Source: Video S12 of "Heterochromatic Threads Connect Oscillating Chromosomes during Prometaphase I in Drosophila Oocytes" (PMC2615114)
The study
The authors image chromosomes in living and fixed Drosophila melanogaster oocytes during prometaphase of meiosis I. They ask how homologs that have not recombined (achiasmate) are positioned on the spindle before metaphase arrest.

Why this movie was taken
Most of the live imaging used FM7/X females, whose FM7 balancer suppresses X recombination but also has rearranged heterochromatin. This oocyte is from an In(1)dl-49/X female; dl-49 has a single euchromatic inversion that greatly reduces X exchange. It tests whether observations with FM7 depend on that particular chromosome. An approximately stage 13 oocyte was injected with OliGreen (DNA) and rhodamine-tubulin (spindle); only DNA is shown, in grey, so the spindle is not visible. Single panel, confocal, maximum projection of 10 planes 1 µm apart, 23–24°C. The printed clock runs from 0.00 to 13.66 min over 16 frames, about 0.9 min apart on average (methods say about 40 s). No scale bar; chromosomes are not labelled in the first and last frames.

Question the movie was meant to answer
How are the chromosomes arranged in this oocyte, and does their arrangement change over time?

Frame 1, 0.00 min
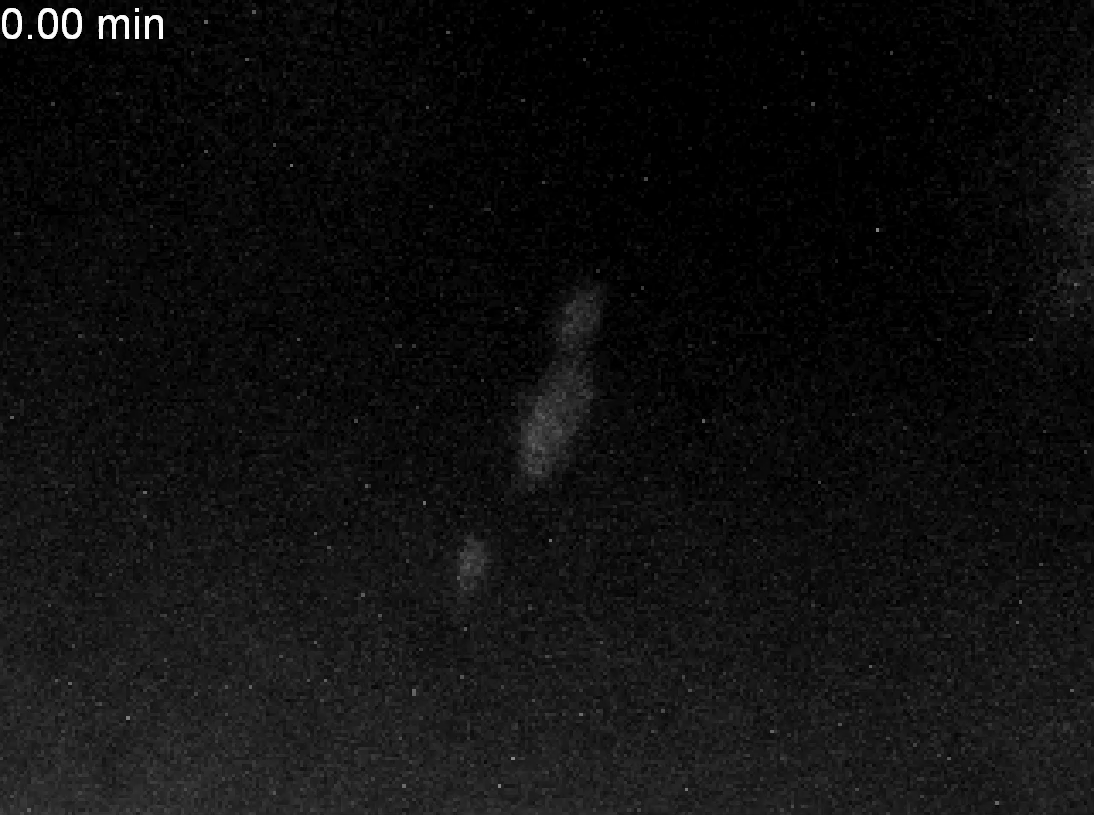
The oocyte is in meiosis I, with its homologs being positioned on a spindle that forms without centrosomes: in *Drosophila* females, microtubules gather around the chromosomes and are then focused into two poles. Chiasmata normally hold the large homologs together, so that opposing kinetochore pulls create tension and keep the bivalents near the spindle middle. The tiny fourth chromosomes never recombine, and here the dl-49 inversion means the X pair usually lacks a crossover too. From other work, such homologs rely on paired heterochromatin to co-orient, while the chromokinesin Nod pushes them away from the poles. The movie asks whether an X pair without FM7's rearranged heterochromatin also leaves the main mass and moves on the spindle.

At the start the chromosomes are already spread out: OliGreen shows one large elongated mass, a smaller lobe joined to one end by a narrow waist, and a compact body fully separate beyond the other end. In the tubulin view of this same oocyte, all three lie inside one long tapered spindle, with the large mass near its middle, the lobe in one half and the compact body in the other. The large mass is probably the chiasmate autosomes, and the outlying bodies probably contain achiasmate chromosomes. The compact body holds about 13% of the OliGreen signal, close to the eighth or so expected for one X and far too much for a fourth alone. The joined lobe holds more, roughly a fifth, so it may contain more than an X. The unequal spacing fits prometaphase, but one frame cannot show movement.

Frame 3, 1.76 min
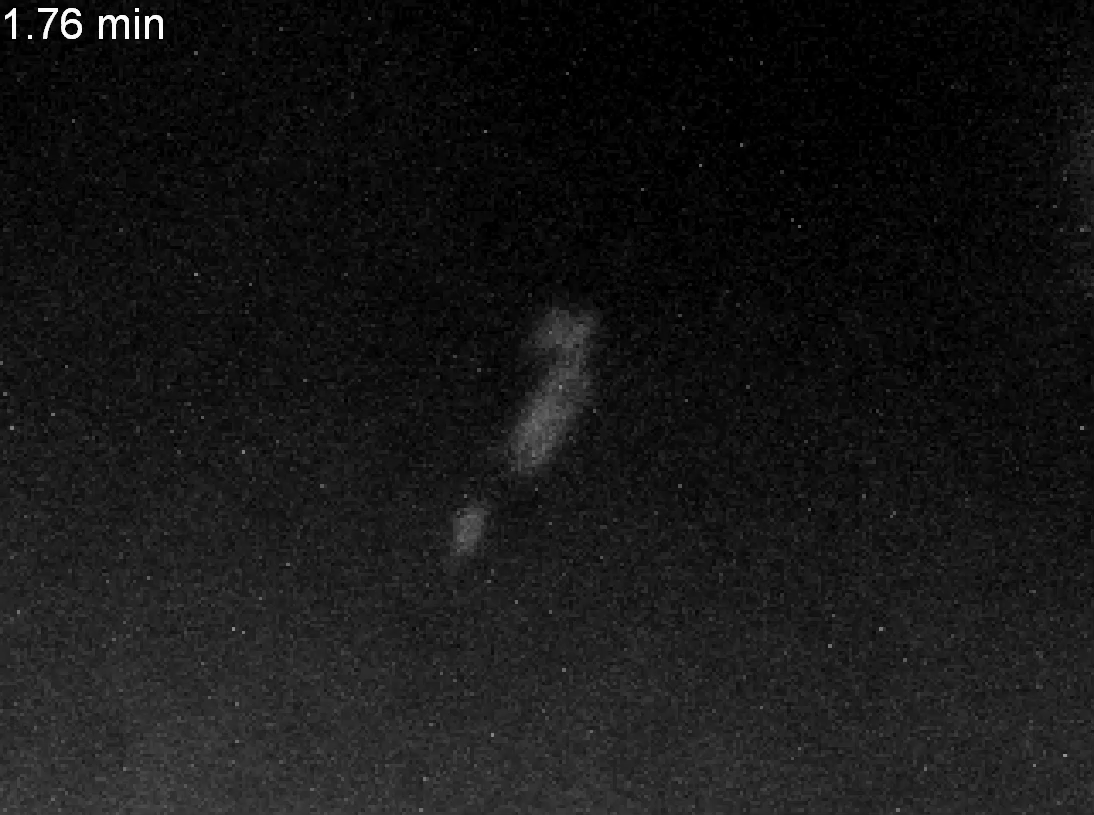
The chromosomes are changing position on the spindle within two minutes, so this arrangement is still dynamic, as expected for prometaphase. The compact outlying body moves toward the large mass, narrowing the gap by nearly 40% without closing it. At the opposite end, the joined lobe also draws inward: its waist fills in by 0.88 min, and by 1.76 min it has become a broader, hooked tip lying partly to one side of the axis. In the tubulin view of this oocyte the spindle shortens by only about 5% over the same time, so spindle shortening or tilting cannot explain the closing gap.

Inward travel from both ends fits a shifting balance between poleward kinetochore pulling and Nod's push away from the poles, though neither force is visible here. The lobe's sideways swing probably means that its chromosomes are pivoting or separating from one another while still touching the main mass. One approach cannot yet show whether these bodies oscillate or are being gathered in.

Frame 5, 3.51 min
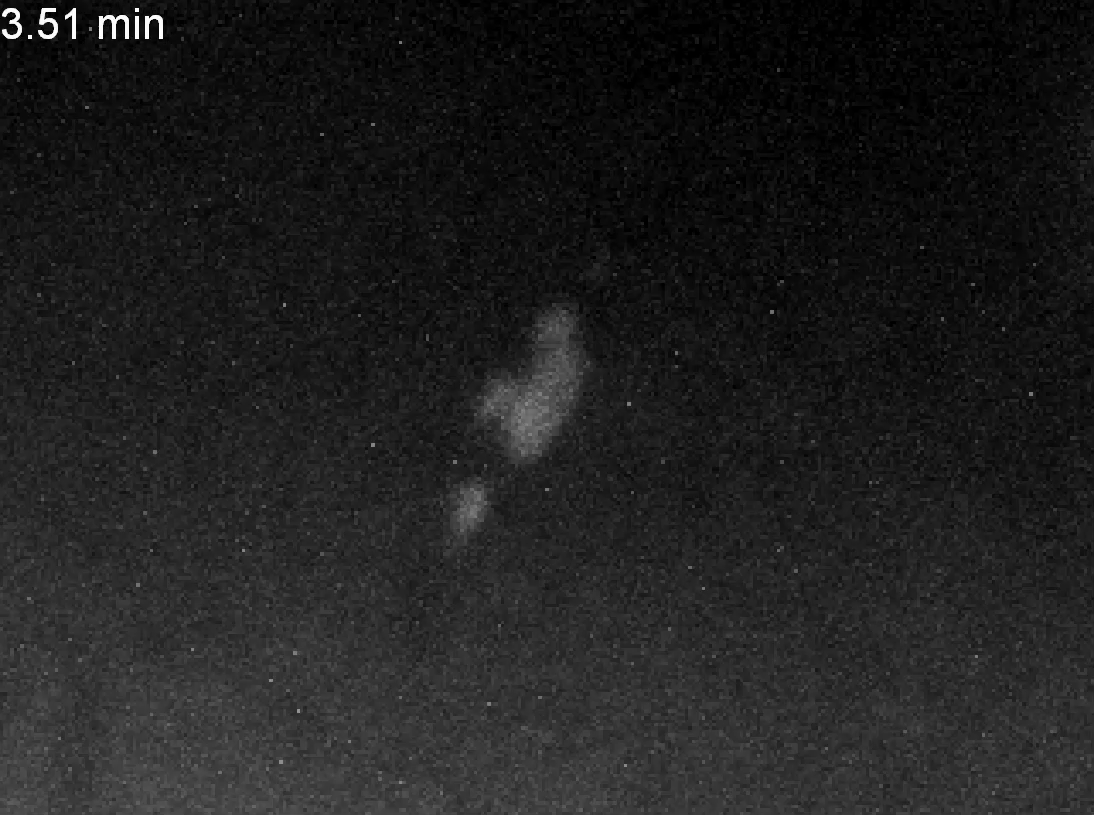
A chromosome is now moving along the flank of the main mass. The hook at one end of the mass becomes a broad shoulder by 2.64 min and a distinct knob nearer the compact body by 3.51 min, with most of the shift in the first step. In the tubulin view of this oocyte, this takes it from well inside one half-spindle to the spindle's midpoint. The steady progress on one flank suggests a chromosome, perhaps an achiasmate X, sliding past the chiasmate autosomes toward the other half-spindle, and the earlier sideways swing was probably the start of that passage. A narrow end remains where the lobe was, however, so probably only part of the lobe has left. Rotation of the mass, or a swinging autosomal arm, could look similar.

The compact body closes over half of its starting gap by 2.64 min, then stops gaining and stays separate, as if poleward pull and Nod's push had come closer to balance. A very faint speck beyond the end the lobe left may be a fourth chromosome, but it barely exceeds the noise.

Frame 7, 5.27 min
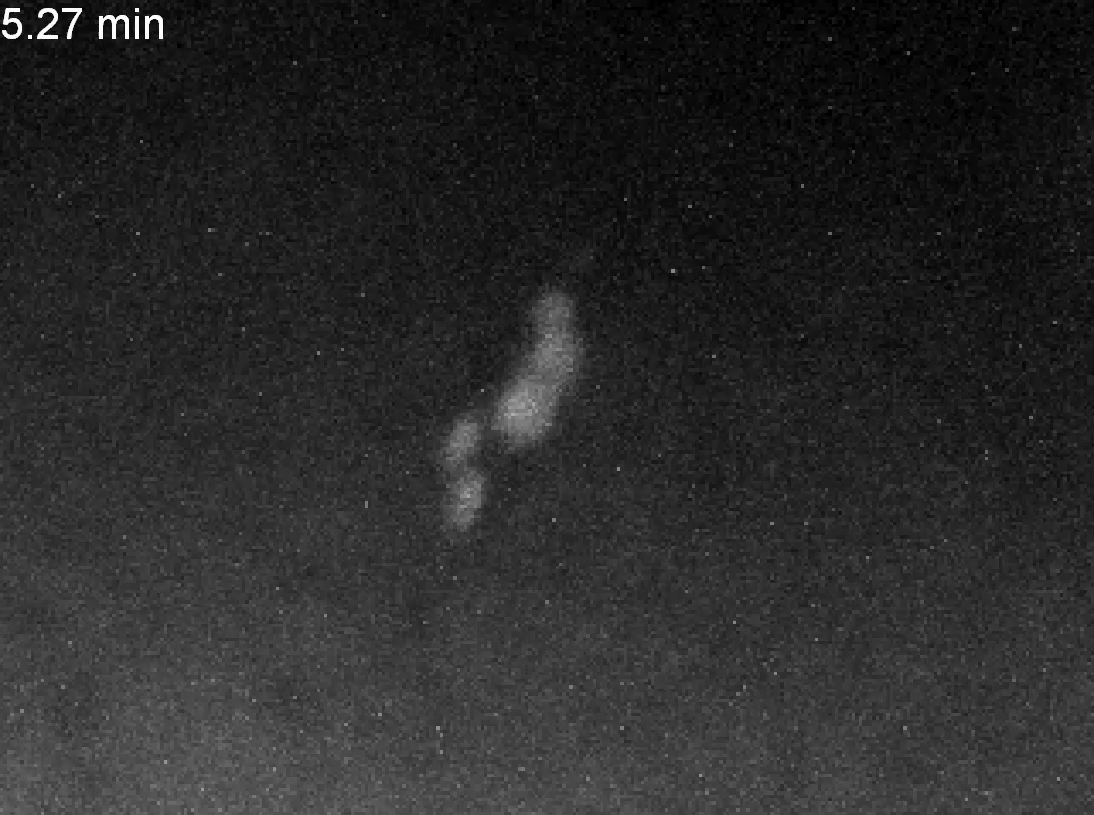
A chromosome has now left the main mass and joined the compact body in the same half-spindle, so both probable achiasmate bodies lie on one side. The flank knob stretches away at 4.39 min, still joined to the mass by a short bridge, and by 5.27 min it is a separate body almost touching the compact one. The tubulin view of this oocyte shows that the knob has crossed the spindle's midpoint, while the compact body shifts little. Its detachment makes rotation of the mass or a swinging autosomal arm an unlikely explanation for the earlier shift.

The two bodies each hold about an eighth to a seventh of the OliGreen signal, close to what one X should hold, so they are probably the X and dl-49 homologs. Other work on achiasmate homologs describes the same arrangement, with both on one side of the plate, and DNA threads that can link them (PMC2631148). Such a thread or retained heterochromatic pairing might draw them together, but kinetochore pulling toward the same pole would also fit. With kinetochores unseen, their orientation cannot be judged from position alone.

The spindle itself shortens by about 9% in this interval, mainly at the compact body's end, although tilting could contribute. The faint material beyond the mass's far end is now clearly above noise, making a fourth chromosome there more plausible.

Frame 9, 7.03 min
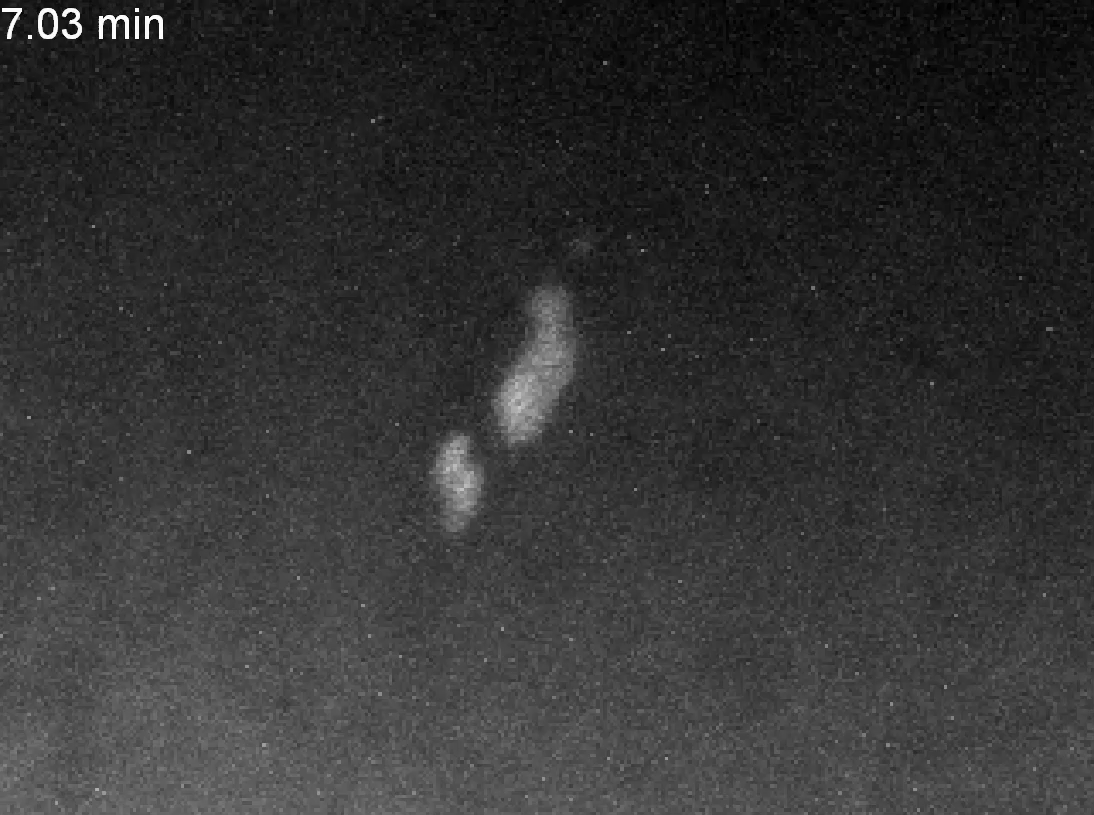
The two probable X homologs have drawn together into one compact unit in the same half-spindle. They touch end to end by 6.15 min, and by 7.03 min they overlap side by side in a shorter, thicker body with only a slight notch between them. The projection could exaggerate this contact, but the progressive shortening favours real approach. They stay apart from the autosomal mass, so they have associated with each other rather than being gathered into it.

Residual heterochromatic pairing, or DNA threads like those seen between achiasmate homologs in other work (PMC4207608), could have pulled them together; kinetochore pulling toward a shared pole could also have done so. They show no visible separation toward opposite poles, but without kinetochores in view this does not tell which way each one faces.

The faint material beyond the mass's far end is now a small distinct dot holding about 1% of the OliGreen signal. That is roughly what a single fourth chromosome should contain, which strengthens the case for one. Its partner might be the dim tapered tip on the pole-facing end of the joined pair, but this is a guess. The autosomal mass hardly changes.

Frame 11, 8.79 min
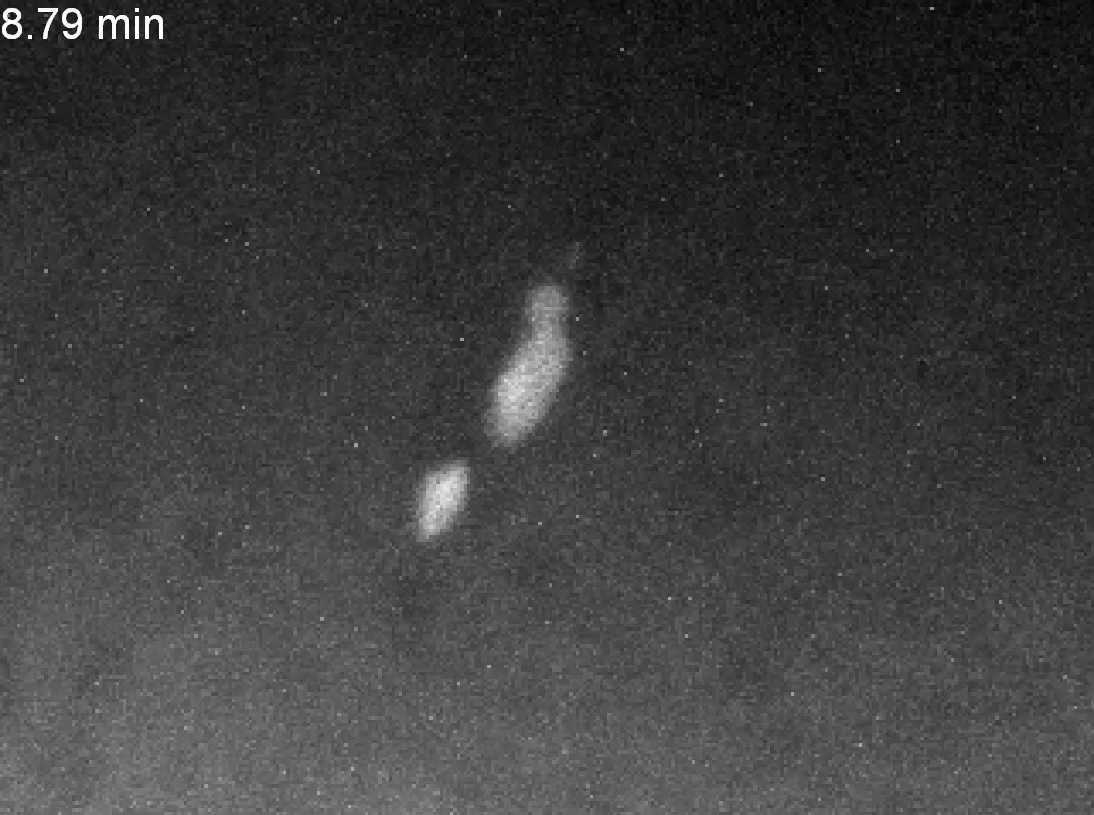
The two probable X homologs have now packed into a single body that moves as one unit. Their notch is gone by 7.91 min, leaving a rounded body with a thin, faint tail toward the pole. By 8.79 min it is a shorter, smooth, pointed body lying along the spindle axis. It brightens relative to the autosomes while its share of the total OliGreen signal stays near 28%, which fits two chromosomes stacked over each other rather than DNA being added. The projection cannot separate pairing from simple overlap.

The pair has also shifted slightly poleward, widening its gap from the nearly stationary autosomes. The tubulin view of this oocyte shows the nearby pole holding almost still meanwhile, so the shift is real travel along the spindle. Net pull toward that pole is a likely cause, though which kinetochores are attached is unknown. The tail's disappearance could mean that a fourth chromosome has moved into line with the pair, or that a trailing arm has been drawn in.

At the autosomes' far end, a neck sets off a rounder knob, perhaps one bivalent or arm becoming distinct. The faint material beyond it persists as a short axial streak, still consistent with a fourth chromosome.

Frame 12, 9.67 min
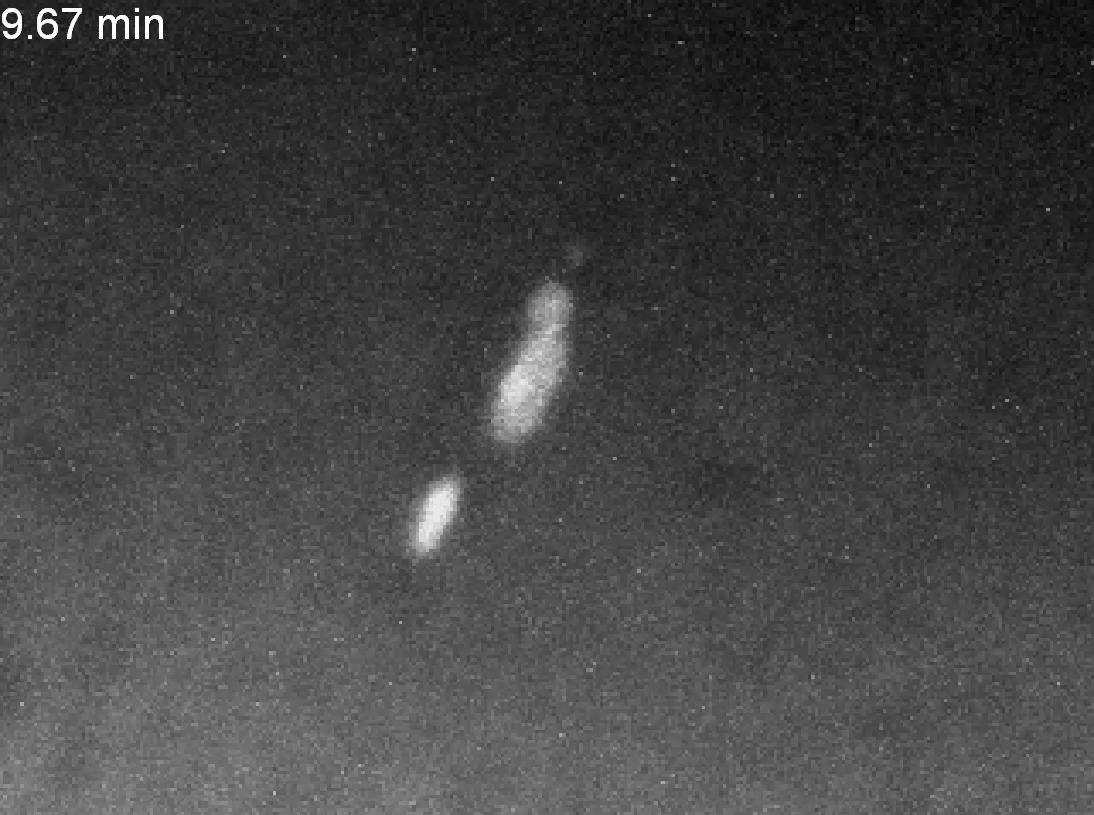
The probable X pair is still moving poleward as a single unit, continuing the shift seen at 8.79 min. Its gap from the autosomes widens again to nearly twice its 7.91-min size, while the autosomal mass and the nearby pole stay almost in place. The pair is therefore moving relative to the chiasmate chromosomes rather than drifting with the spindle. Poleward kinetochore pulling probably outweighs Nod's opposing push.

The pair also becomes slimmer and slightly longer. It is brighter, but so are the autosomes, by about the same proportion, so this probably reflects rising dye signal across the field rather than tighter packing. Its two chromosomes have probably aligned more closely along the spindle axis, or rolled so that one lies behind the other in this projection. With kinetochores unseen, their co-orientation remains unknown; only the absence of separation toward opposite poles is established.

At the autosomes' far end, the knob and neck persist, supporting a distinct bivalent or arm there. The faint material beyond is again a compact dot at the same place, consistent with a fourth chromosome holding its position.

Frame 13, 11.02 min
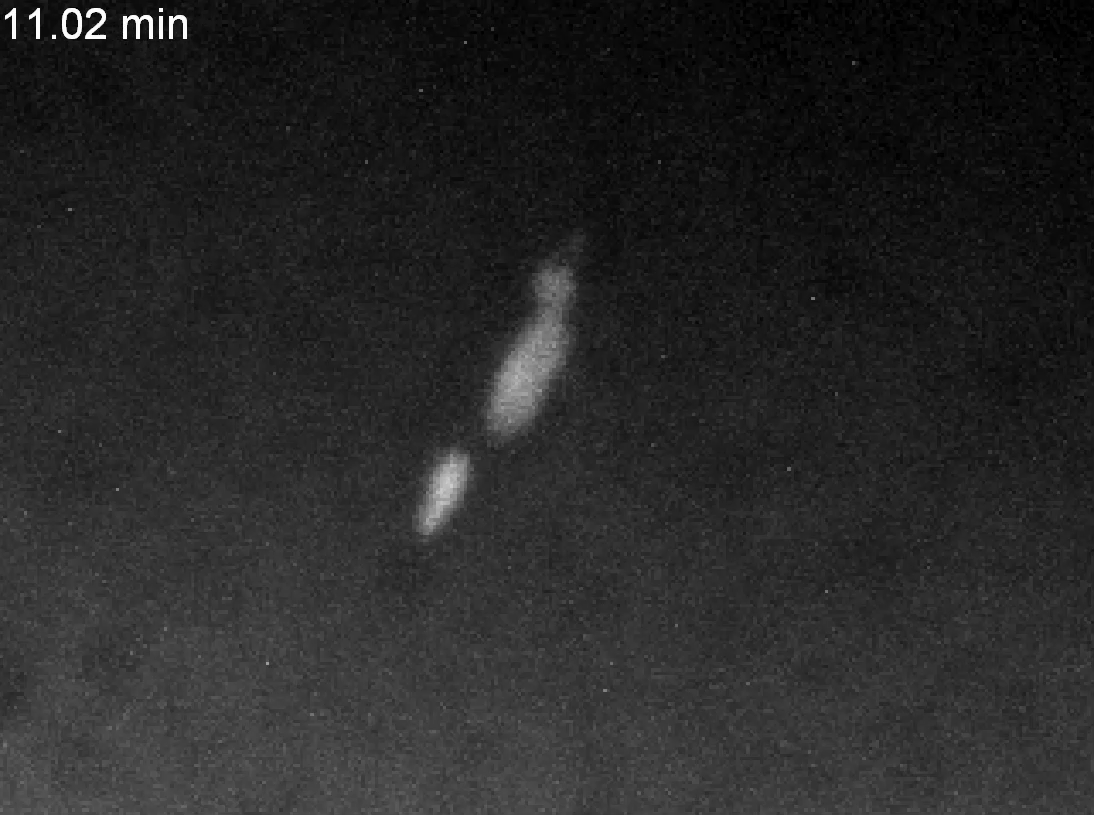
The probable X pair has reversed direction and is moving back toward the autosomes, closing most of the gap that widened up to 9.67 min, so the poleward movement was a brief excursion. The autosomal end facing the pair moves the same way but only about a third to a half as far, so drift of the whole spindle cannot explain all the approach. The pair nearly keeps its length and axial alignment, so the two chromosomes still travel together. Its dimming is shared by the whole field and is not evidence of unstacking. Probably the balance has tipped from kinetochore pulling toward Nod's push away from the pole.

At the other end, the knob moves outward and its neck lengthens and narrows, as if a chromosome or arm were being pulled toward the opposite pole. The main mass with its knob still holds about 70% of the OliGreen signal, roughly what chromosomes 2 and 3 alone should contain, so an autosomal bivalent or arm is the likelier identity. The faint dot beyond it is again an axial streak, now nearly reaching the knob: perhaps a stretched fourth chromosome, or a DNA thread.

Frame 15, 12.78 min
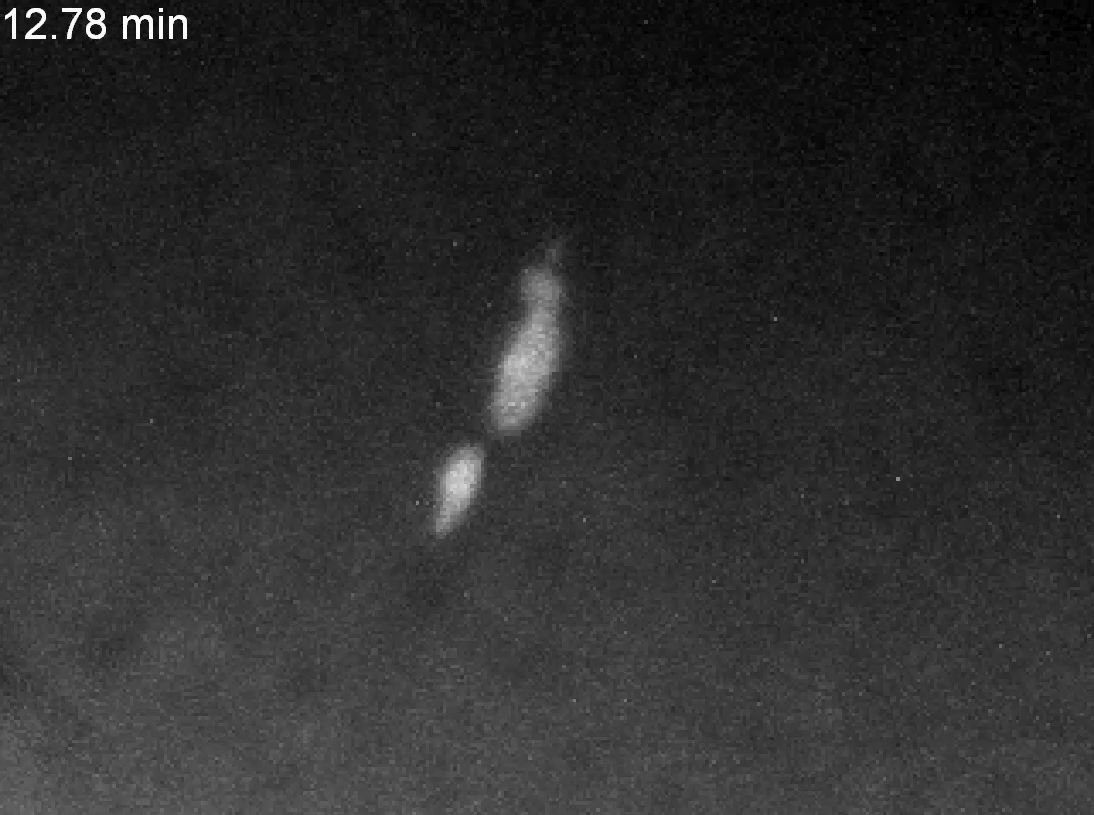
The chromosome array is settling, with the 11.02 min return of the pair now almost complete and a counterpart to it at the other end. The probable X pair's centre moves a little further toward the autosomes by 11.90 min, but the narrow gap between them hardly changes through 12.78 min and the two do not merge. Poleward pull and Nod's push may again be close to balance there, though slight bending of the array complicates small changes in spacing.

The pair also reshapes: its autosome-facing part broadens while a tapered tip points poleward by 12.78 min. Its two chromosomes have probably slid over each other without parting, perhaps with one centromere leading poleward, but still show no visible separation to opposite poles.

At the far end, the knob settles back and its neck thickens by 12.78 min. The outward stretch was therefore transient, like a brief poleward tug on a chromosome or arm that remained attached. The faint streak persists beyond it, now almost continuous with the knob, so a DNA thread or trailing arm is as plausible as a separate fourth chromosome.

